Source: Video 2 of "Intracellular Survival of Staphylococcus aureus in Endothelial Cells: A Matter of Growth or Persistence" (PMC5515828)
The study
The authors infect human cells in culture with the methicillin-resistant S. aureus strain USA300 and follow what happens to bacteria taken up by the cells and to the host cells, using colony counts, confocal and electron microscopy and live imaging.

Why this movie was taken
It follows individual infections over time. A confluent layer of EA.hy926 human endothelial cells was infected with wild-type USA300 expressing GFP (about 1 bacterium per cell) for 1 h, then washed; imaging began 1 h after infection. Gentamicin, which kills bacteria outside cells but enters cells poorly, was present throughout. Green: GFP bacteria (maximum Z-projection). Red: propidium iodide, DNA of dying or permeable cells. Grey: bright field (median projection). Single panel. The printed clock runs from 00:00:00 to 64:10:00 (h:min:s), about 25 min per frame over 155 frames, although the methods say 20 min. Scale bar 50 µm.

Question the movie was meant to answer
What happens over about 64 h to the internalized bacteria and to the cells that contain them?

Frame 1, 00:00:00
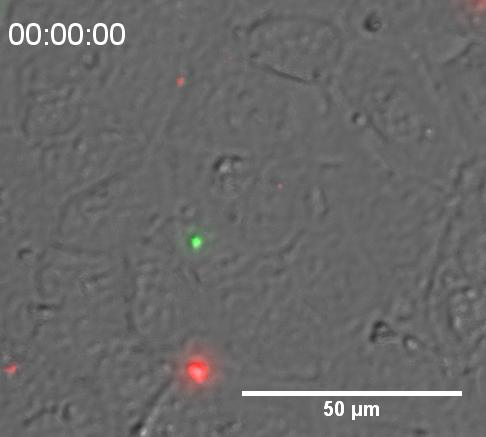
A confluent endothelial sheet has just met S. aureus, and at this point the host cells look undisturbed. EA.hy926 cells lie flat and joined edge to edge, so their borders and nuclei are only faint in bright field. In other work, S. aureus coats itself with host fibronectin, which bridges its surface adhesins to α5β1 integrin and induces even these non-professional phagocytes to engulf it. The bacterium then sits in a vacuole that normally acidifies and fuses with lysosomes. It may be killed, persist, multiply there, or break into the cytosol and kill the host with toxins. Gentamicin removes bacteria left outside, so sustained growth should come mainly from those sheltered within cells.

Here GFP marks a single compact focus, about 2–3 µm across with its glow, enough for one coccus or a small cluster. It lies within the sheet and is probably internalized, but a Z-projection cannot prove that. No propidium iodide marks a nucleus around it, so the apparent host still has an intact membrane. The bright propidium-stained body nearby, about 5 µm wide, is smaller than a healthy nucleus and is probably a shrunken dead nucleus or DNA debris that predates any effect of this focus.

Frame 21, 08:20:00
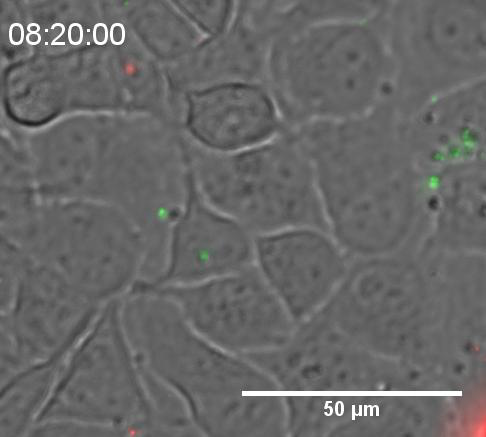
The followed bacteria persist without net growth, inside a host that tolerates them. One GFP focus stays compact within the same endothelial cell for over 8 h while that cell changes shape and neighbours slide past, which makes internalization more likely. Freely growing S. aureus can divide about every half hour, so this focus is either held in check or losing cells as fast as it gains them. Its total GFP falls to less than a third by about 03:45 and then holds. The focus stays equally narrow, which argues against defocus, and the loss stops, which argues against steady bleaching. Killing of some cocci or quenching in an acidifying vacuole fits better. The host still excludes propidium iodide.

Other hosts differ. A cell carrying a cluster of GFP foci migrates in from the side without propidium staining; the wider field shows it already held many bacteria at the start, so its load need not reflect growth. The GFP glow in one corner comes from a cell just outside this view that fills with bacteria and turns propidium-positive within hours. The propidium-stained body that follows it there is a separate dead cell pushed against it, with little GFP of its own. Foci beside mobile dark granules may be bacteria on debris. The original dead body has drifted away.

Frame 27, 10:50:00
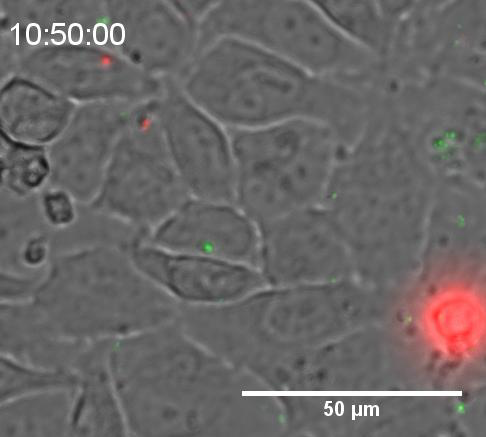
The followed bacteria remain contained, and their endothelial host is still alive. The GFP focus stays compact in the same cell for another 2.5 h while neighbours squeeze that cell and its shape changes. The host excludes propidium iodide, so nothing here suggests toxin damage to its membrane. The focus has regained about half again of its 08:20 signal without becoming sharper or wider, which argues against continued killing, bleaching or a shift in focus. Relief from acid quenching or a first slow division could each explain it.

The cell holding many GFP foci also remains propidium-negative, and its foci spread apart and regroup without a clear increase, so a large load has not yet become lethal.

The dead cell at the edge has drifted fully into view. Its strongly stained core, about 13 µm across, shows a permeable membrane and accessible DNA, but little GFP, so infection as its cause remains unproven. Dark, propidium-negative bodies that arrive at the opposite edge are possibly apoptotic fragments. The GFP focus beside a dark granule moves quickly across the sheet and vanishes, supporting bacteria on loose debris.

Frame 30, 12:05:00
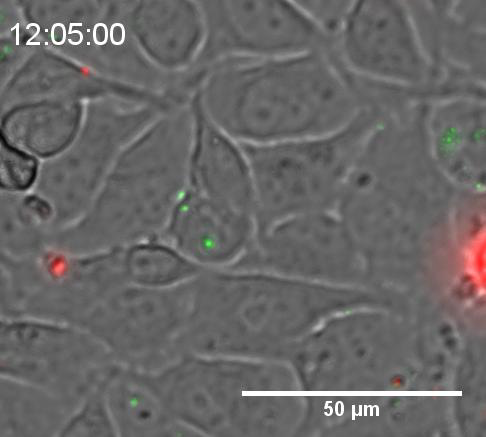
The followed host is contracting, and its bacteria stay in one compact focus whose GFP keeps recovering. Between 10:50 and 12:05 the flat, wedge-shaped cell draws in to a rounder, pear-shaped form, and the spindle-shaped neighbour beneath it shortens to a small oval. Since the uninfected-looking neighbour changes too, crowding and migration within the sheet explain this at least as well as toxin injury. The host still excludes propidium iodide. Its focus now emits about twice the GFP it had at 08:20 without widening; slow multiplication or less quenching in its vacuole would both fit.

Extra GFP foci appear at the host's border from 11:40, and two lie there at 12:05. They are probably bacteria or bacterial debris arriving from outside: they appear abruptly away from the original focus, which does not break up, and one beside a refractile granule is gone by the next frame. Uptake is not yet shown.

The heavily loaded cell stays propidium-negative without clear bacterial growth. Some of the dark fragments, called propidium-negative earlier, now show propidium signal, which fits apoptotic debris becoming leaky.

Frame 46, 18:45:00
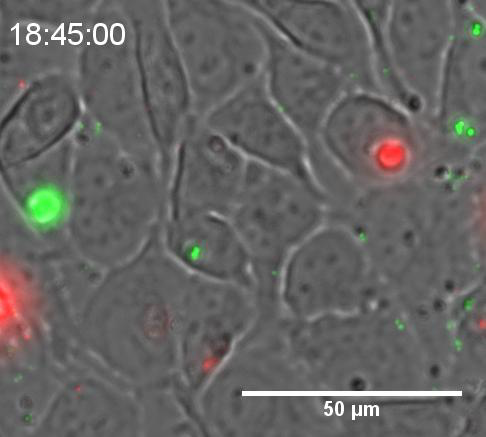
Two infections in this sheet now diverge, with one host carrying an expanding bacterial load while the followed host holds a small one. A large GFP mass appears at the sheet's edge of view from about 14:35 and moves in with its cell. Its total GFP doubles between 17:05 and 18:45 as it widens from about 6 to 9 µm, glow included. That suggests replication with a doubling time of about 1.5–2 h, although defocus could exaggerate it. Its round outline suggests a packed vacuole, but a dense cytosolic microcolony is possible. No propidium iodide marks it, so the apparent host's membrane still holds.

The followed focus brightens steadily until about 16:40, to roughly four times its 08:20 minimum and back to its starting level, then holds there as it becomes elongated and lobed. Slow growth from the few cocci that survived the early loss, with a doubling time of about 4 h, would fit; so would recovery from acid quenching. Its host remains propidium-negative. The extra foci at its border did not stay, so they were not taken up.

Just below, a neighbour turns granular and rough-edged by 16:40 around a faintly propidium-stained body about 8 µm wide, then looks smooth and flat again with the body still inside. It may be engulfing a dead cell's remains, or the body may be its own leaky nucleus. The condensed propidium-stained body elsewhere carries no visible GFP, so that death cannot be tied to infection.

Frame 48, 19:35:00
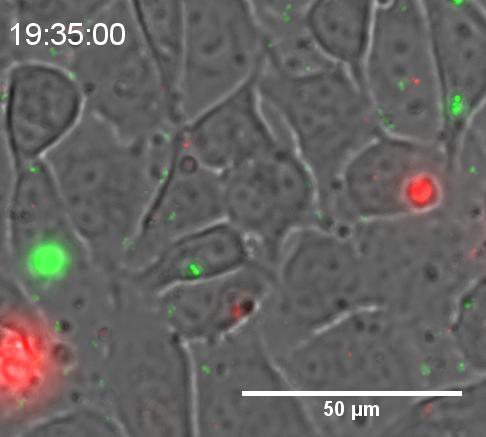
The endothelial hosts keep remodelling and moving while carrying their bacteria, and neither followed infection expands clearly. The large GFP mass travels about 12 µm with its propidium-negative host. It becomes more uniformly bright, but its total GFP is flat and it stays about 9 µm wide, glow included. Continued doubling at the earlier rate would by now have widened it to 10 µm or more, so growth has probably slowed, unless packing and out-of-plane growth hide it.

The original host stretches from an oval into a spindle, possibly crawling or squeezed by neighbours, and still excludes propidium iodide. Its lobed focus persists as two or three touching spots without further increase.

The neighbour just below keeps a dark, propidium-stained fragment, and another intact-looking cell moves along with the round, condensed propidium-stained body at its edge. Such joint movement fits engulfment of dead-cell remains (efferocytosis), though remains adhering to the surface would look the same.

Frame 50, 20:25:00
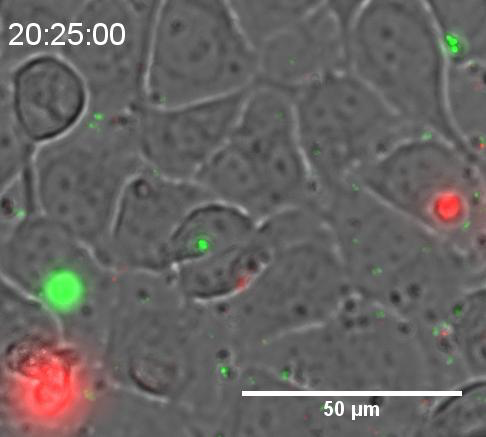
The sheet keeps rearranging around two infections that are still contained. The large GFP mass stays round and about 9 µm wide, glow included, while it travels about 7 µm with its propidium-negative host. Its stable width gives no sign of net growth, though growth in depth or saturated signal could be missed. The bacteria still do not seem to have breached the host's outer membrane.

The followed focus goes from touching spots to an elongated one, then to a single compact spot. Its total GFP hardly changes, so a few cocci turning within a vacuole explains the change of shape; the small load gained by 16:40 is being held rather than lost. Their host shortens from a spindle into a dome, and the neighbour below compacts too, so local crowding remains likely.

The large dead cell moves in beside the heavily infected host, now granular and crumpled. It carries little GFP, so infection remains unproven as its cause. The condensed propidium-stained body still travels with its intact-looking cell, supporting firm attachment or engulfment.

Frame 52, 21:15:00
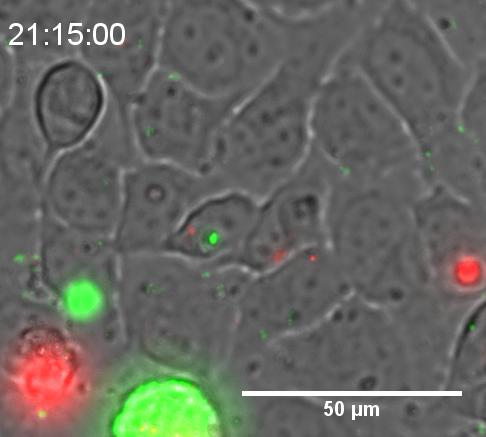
Some endothelial hosts clearly fail to restrain S. aureus: a rounded, cell-sized body packed with GFP bacteria now enters the view beside the dead cell. Its visible part spans about 24 µm, against about 9 µm for the earlier mass, and the texture at its rim suggests many clustered bacteria. In the wider field around this view it is a cluster of only about 7 µm at 17:05, fills a whole cell outline by 19:35, and gains propidium signal from about 20:00. Intracellular replication therefore overran this host in about 2.5 h, and its membrane then became permeable. Propidium signal overlaps the bacteria here too, and a strongly stained body lies against it just beyond the edge, either its own nucleus or another dead cell. Its round outline suggests a host lifting off the sheet.

The other two infections stay contained. The 9 µm mass still does not widen, and the followed focus remains compact while its host stretches into a teardrop. A faint propidium spot appears in that host, too small for its nucleus; it is probably debris. The neighbour moves alongside, still carrying its stained fragment, which supports engulfment or firm attachment.

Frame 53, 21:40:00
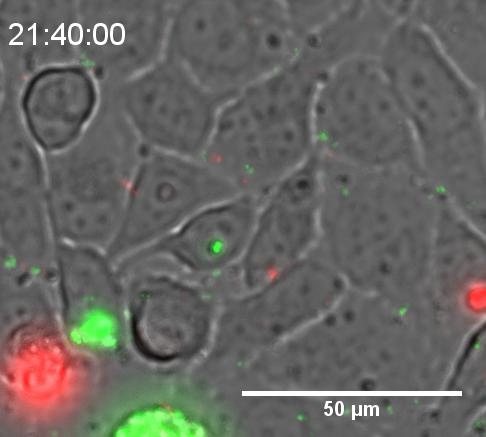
The large GFP mass loses its round outline: by 21:40 it is an uneven clump about 10 µm across, with small lobes along one side. Its host has narrowed into an arched shape but still excludes propidium iodide. The bacteria may be spreading out of a ruptured vacuole, or the clump may have been squeezed, turned or come into sharper focus. The last option would mean the earlier disc was partly blur, weakening the packed-vacuole reading. Without a vacuole or cytosolic-escape marker, escape is unproven.

Between the two hosts, a previously flat cell rounds up within one frame to a thick body about 18 µm wide. It is the cell that carries the faintly propidium-stained body, and apparently the one that turned granular and then smooth again around 17:00. It has little GFP, and its propidium signal stays far weaker than in the dead cells. A second bout of contraction, mitotic rounding, early detachment and death are all possible; two daughters would favour mitosis.

The followed focus stays compact. The propidium speck in its host is gone, supporting debris rather than membrane damage. The heavily packed body has mostly moved out of view, so its further course cannot be judged here.

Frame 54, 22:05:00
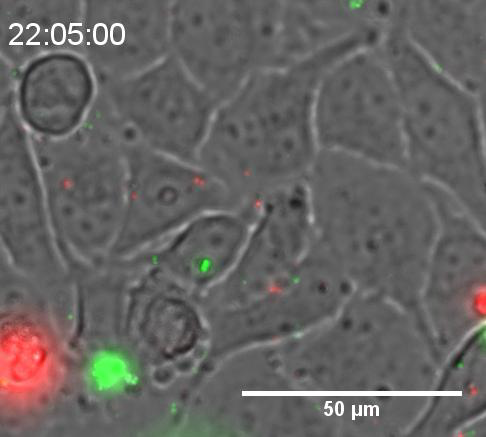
The thick cell between the two infected hosts contracts violently rather than dividing. Within 25 minutes it shrinks from about 18 to 13 µm, turns granular with a ragged margin, and extrudes round blebs up to 4 µm wide. No daughter cells are visible, which makes mitosis unlikely. A weak propidium signal surrounds its core, as in the faintly stained body it carried while flat, and remains far below that of the dead cells. Shrinkage and blebbing fit early apoptosis, in which caspases weaken the cortex, but the same cell apparently went through a granular, rough-edged phase around 16:40 and smoothed out again, so a reversible bout of actomyosin contraction is also plausible. It carries little GFP; toxins from neighbouring infections, crowding or stress from the remains it carries are all possible causes.

The large GFP mass moves about 10 µm and becomes more compact, its main body still about 9 µm wide with a small cluster at one side. This partial reversal weakens the idea of vacuole rupture. No propidium signal marks its host, although that cell's outline is now hard to trace. The followed focus becomes slightly elongated, as it has before, while its propidium-negative host retracts its tail into an oval.

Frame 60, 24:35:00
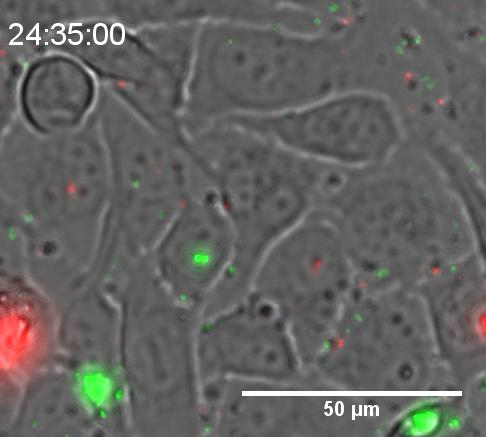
The followed bacteria now begin to outgrow their long-held size. From about 23:45 their GFP focus exceeds every earlier value: total signal rises about 1.6-fold between 22:05 and 24:35, and the spot widens from about 4 to 5 µm, glow included, as it turns and ends as two touching spots. The rise continues over successive frames, so a few cocci merely turning does not explain it; replication in one compartment does. Their host flattens into a polygonal shape and excludes propidium iodide.

The cell that seemed to be dying has recovered. By 22:30 its compact, blebbing body is replaced in the same place by a smooth, flat cell with a faint propidium-stained patch at its centre, like the body the contracted cell carried, and it later spreads along its neighbours. This favours respreading of the same cell after transient contraction over the apoptosis I proposed. Two daughters are not clear.

The large GFP mass ends irregular but still roughly 9–10 µm wide. A second heavily infected, spindle-shaped cell moves into view with an oval load about 8 µm long and satellite foci. Neither apparent host shows propidium staining, so heavy loads are still compatible with intact membranes.

Small GFP foci, many beside dark granules, become more widespread but rarely hold position. They probably mark bacterial debris from hosts that died elsewhere; their viability is unknown.

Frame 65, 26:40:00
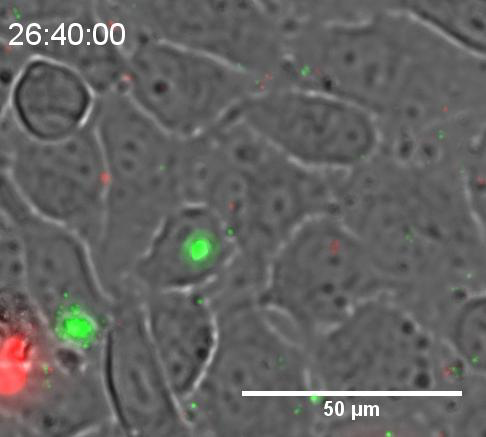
The followed bacteria keep multiplying inside their endothelial host. From 25:00 their GFP focus becomes rounder and brighter, and it widens from about 3 to 5 µm at half height by 26:40, with a growing glow around it. Its total signal nearly doubles in these 2 h, extending the rise that began near 23:45. This persists across successive frames, although some defocus could add to the width. A compact, round cluster fits replication within one vacuole, but a cytosolic microcolony would look similar. A propidium speck beside it at 25:25 is gone next frame, and the host remains propidium-negative.

The older infection goes the other way: its dense core shrinks to about 7–8 µm while small satellite foci gather around it and travel with it past the dead cell. The GFP of core and satellites together falls by about a quarter, so some bacteria or their GFP are being lost, not only redistributed. The satellites' persistence suggests bacteria in several vacuoles or dispersing from the main cluster, reviving possible vacuole rupture without proving it. No propidium-stained nucleus appears there. The spindle-shaped infected cell leaves the view, its fate unresolved.

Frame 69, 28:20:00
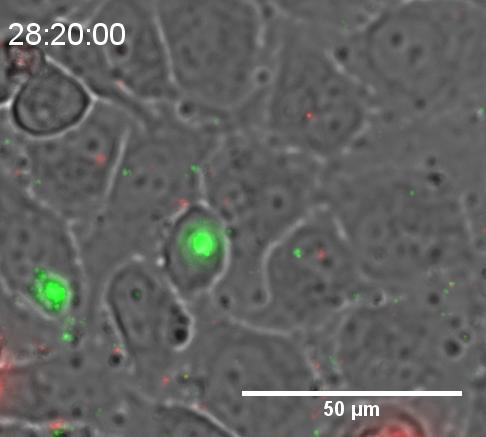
The followed bacteria go on expanding, and their endothelial host now contracts around them. From 27:05 the polygonal cell rounds into a dome, then ends as a thick oval about 14 by 21 µm. Early toxin stress, crowding or preparation for division could each explain this, and the cell still excludes propidium iodide. The dense GFP core widens from about 4.5 to 5.5 µm, an area gain of about half, while its glow spreads. That pace fits the growth already under way, though a cluster raised out of focus by the thickening host would add to the apparent size.

The older infection moves about 9 µm away from the dead cell with a flat, propidium-negative host. Its core is stable and its satellite foci stay around it, supporting several bacterial compartments or local dispersal, without host lysis. Foci with a dark granule just beyond its border may be debris.

Another propidium-stained body, only a faint glow earlier, comes into view at the far edge; it shows little GFP, so its cause of death is unclear.

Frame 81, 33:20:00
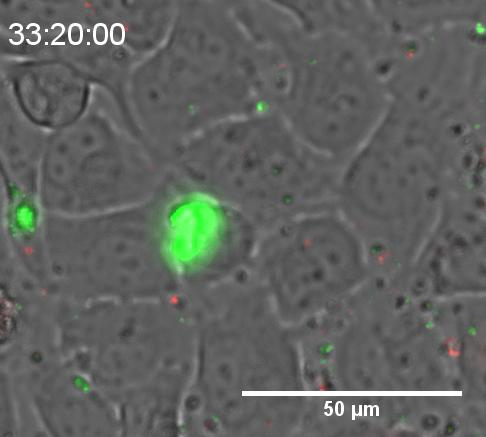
The followed infection has escaped control: its bacteria now replicate strongly inside the endothelial host. Their dense GFP mass widens steadily from about 5–6 µm to about 11 by 16 µm, beyond earlier fluctuations in focus. The visible area grows more than fivefold, suggesting a doubling time of roughly 1.5–2 h, depending on growth in depth. The climb that began near 23:45 therefore continues without a break. The lobed mass could occupy an enlarged vacuole or the cytosol.

The host rounds into a dome by 30:50, with the bacteria toward one side, then respreads beside them. It still excludes propidium iodide, so contraction was not immediate death, and toxins have not visibly permeabilized its membrane.

The older infection instead declines: its core shrinks to about 4–5 µm, its total GFP falls by more than a third, and its satellites become sparse as its propidium-negative host narrows between neighbours. Dispersal alone would not lower the total, so killing or loss of GFP is likely, with defocus a lesser possibility. The two hosts therefore have opposite outcomes within the same sheet.

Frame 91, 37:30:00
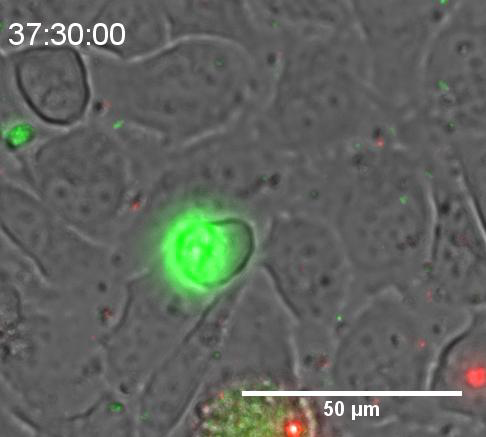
The followed host is rounding up around its bacterial load, and it still excludes propidium iodide. From 34:35 the endothelial cell draws in its flat margin, reversing its earlier respreading, and becomes a compact body about 20 µm across with a sharp dark edge. Bacteria now occupy more than half its outline, with a bacteria-free remnant on one side. Lost adhesion or toxin stress could explain this, but another GFP-negative cell stays similarly rounded without propidium staining, so rounding is not specific to infection.

The GFP mass widens only to about 15 by 17–19 µm, far less than the earlier doubling time predicts. Growth may be slowing as space or nutrients run out, or continuing upward as the host thickens.

A granular body filled with diffuse GFP and propidium specks enters view from about 34:10, with a compact propidium-stained spot by 37:30. Its size and place match the packed host of 21:15, which the wider field shows turning granular and propidium-positive just outside this view. That gives a second endpoint: a host that dies permeable but keeps its bacteria together. The older infection keeps dwindling: its cluster is now about 5 µm wide with less GFP than at 33:20.

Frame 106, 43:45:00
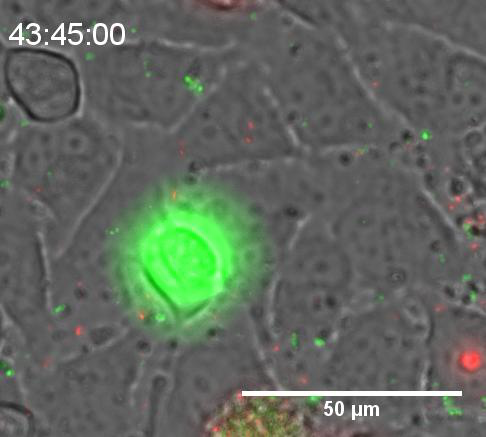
The followed bacteria have nearly filled their endothelial host, yet that cell has still not visibly lysed. GFP replaces the bacteria-free remnant by about 40:50, and the mass reaches roughly 20 by 22 µm at 43:45. Its area at most doubles in six hours, so expansion is much slower than before 33:20, probably because space or nutrients limit it, although growth in depth is hidden. The broader glow fits a thicker, brighter load.

The host changes from round to oval to angular without respreading, suggesting pressure from neighbours and a cortex that still holds. Only propidium specks, probably debris, lie at its border, and no propidium signal lies within the mass. Bright GFP does not simply hide it, because the packed host of 21:15 showed propidium among equally dense bacteria. Membrane integrity is therefore likely.

A neighbouring flat cell carries a new GFP cluster from 39:10 that stays for over four hours and loosens into several spots. Its persistence, unlike drifting debris, suggests uptake or firm attachment; its source and viability are unknown. The older infection has largely left the view, so its fate is unresolved here.

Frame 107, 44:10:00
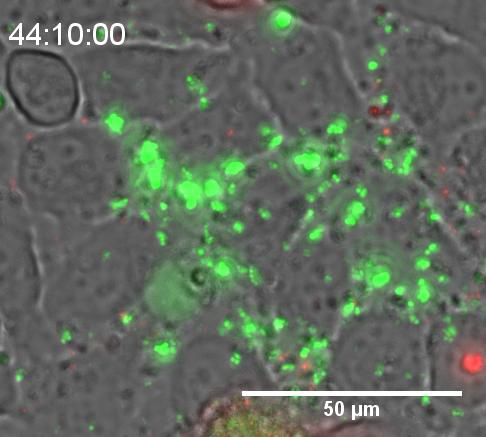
The followed host has ruptured, ending its long containment of S. aureus. Within one 25-minute interval, the packed cell of roughly 20 by 22 µm is replaced by scattered GFP clusters, the largest about 6–7 µm wide, spread over some 70 µm and mostly to one side. Such sudden dispersal fits membrane failure followed by fluid carrying bacterial aggregates across the sheet, rather than growth. Pore-forming toxins, phenol-soluble modulins or pressure from the load could have caused it, but the movie cannot separate these.

Near the original site remains a round body about 12 µm wide with weak, diffuse GFP, probably a host remnant holding GFP leaked from dead bacteria, though defocus could contribute. It shows no clear propidium-stained nucleus, so lysis either outpaced the sampling or left little stainable DNA there.

Neighbouring cells keep their borders and exclude propidium iodide. The released bacteria are now exposed to gentamicin; clusters lying over neighbours do not yet prove uptake, and GFP does not prove viability.

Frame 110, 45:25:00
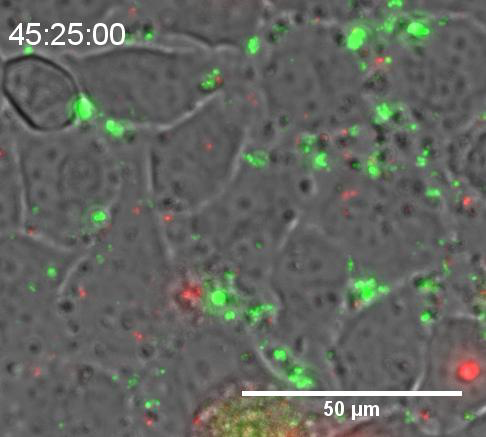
The ruptured host's remnant is now visibly dead, and the bacteria it released are thinning out rather than overgrowing the sheet. By 44:35 the remnant loses its diffuse GFP, and a granular, propidium-stained body occupies nearly the same place. Its core is about 5 µm wide at 45:00, with a weaker halo of about 12 µm, then looks fragmented and dimmer by 45:25. This fits condensed host DNA in a leaky remnant, though debris settling there is possible. It revises my suggestion that lysis left little stainable DNA: staining may simply have lagged rupture.

Most GFP clusters change position between frames and become fewer, so fluid probably carries loose aggregates away; gentamicin may also be killing exposed bacteria. Two groups stay near neighbouring cell borders throughout, suggesting attachment or possible uptake. The surrounding endothelial cells remain flat, propidium-negative and apparently continuous, with no obvious gap, so rupture has not yet caused visible local lysis.

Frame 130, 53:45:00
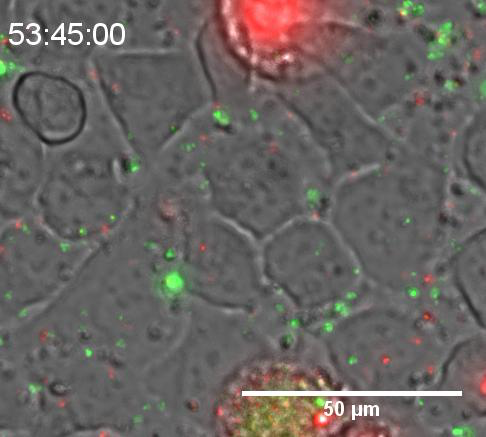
The endothelial sheet weathers the rupture: over eight hours, cells at the release site stay joined and propidium-negative, shifting into compact polygons with sharper borders and no visible gap. Any toxins released were probably too dilute to lyse neighbours.

GFP clusters become smaller and sparser, and none grows steadily in one place. Many lie along borders or beside dark debris, but they keep changing position; one is smeared into arcs at 48:20, as if drifting during acquisition. Wash-away and gentamicin killing could both contribute. The two groups I thought might be attached do not persist, so that evidence for uptake fails. One neighbour carries a small propidium speck as it moves, perhaps engulfed debris.

A granular body, probably the ruptured host's remnant, shifts around and fades, suggesting DNA breakdown or dispersal. A large, strongly propidium-stained dead cell enters from the edge with little GFP, so its cause of death is unknown. The rounded GFP-negative cell still excludes propidium iodide.

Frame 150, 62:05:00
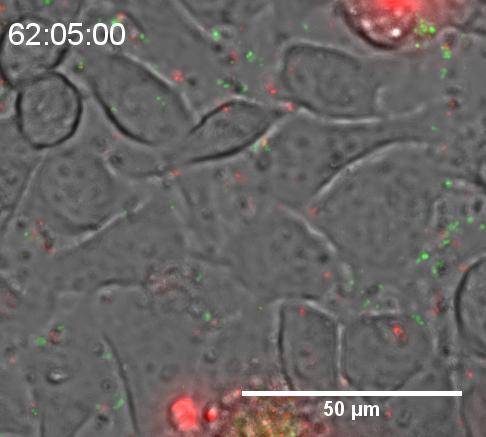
About 18 hours after the rupture, the endothelial sheet shows no new expanding infection. GFP clusters become fewer and dimmer: the brightest shifts about 18 µm by 55:00, then leaves its site, and a clump at a nearby border is largely gone by 57:55. Gentamicin killing, GFP loss and wash-away would all thin them. Yet the followed infection stayed quiet for a day before growing, so a few sheltered, dormant bacteria cannot be excluded.

Propidium-negative cells at the release site slide and lengthen into spindles, apparently still joined, so the sheet remains motile. The weakly stained granular remnant has not dispersed, as I suggested, but persists and shifts with surrounding cells, perhaps adhering or engulfed.

A large granular body at the sheet's edge mixes GFP and propidium signals throughout, fitting a dead, heavily infected host. Its GFP fades without outgrowth, probably as bacteria or their protein degrade. One rounded GFP-negative cell still excludes propidium; a second now lies beside it, again showing rounding without visible infection.

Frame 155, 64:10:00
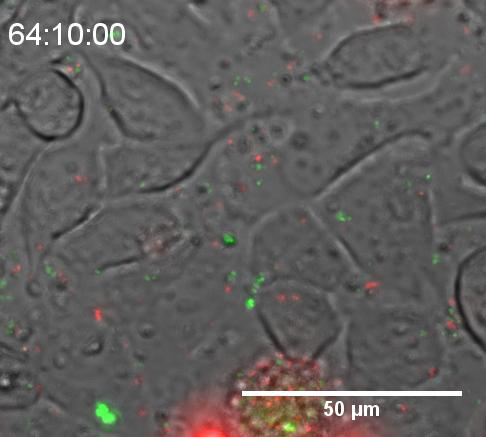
The sheet ends the movie intact and still remodelling, with no new intracellular outgrowth visible 20 hours after the followed host ruptured. Propidium-negative cells keep sliding and respreading, and the central spindle flattens into a longer border by 63:45. The ruptured host's remnant still travels with one of these cells, supporting adhesion or engulfment.

The granular dead host moves further into view. Its diffuse GFP is now faint, but compact bright foci lie on and beside it from 62:30, as they did briefly around 57:55, and they change place from frame to frame. Some bacteria there may survive or be shed, though drifting aggregates landing fits the movement better. At 64:10 a bright clump about 5–6 µm across appears abruptly on flat cells nearby, which fits arrival rather than local growth. Another focus beside a dark granule stays within about 7 µm from 62:55, suggesting loose attachment or uptake.

So containment, replication and host rupture can be followed here, but reinfection is unproven.

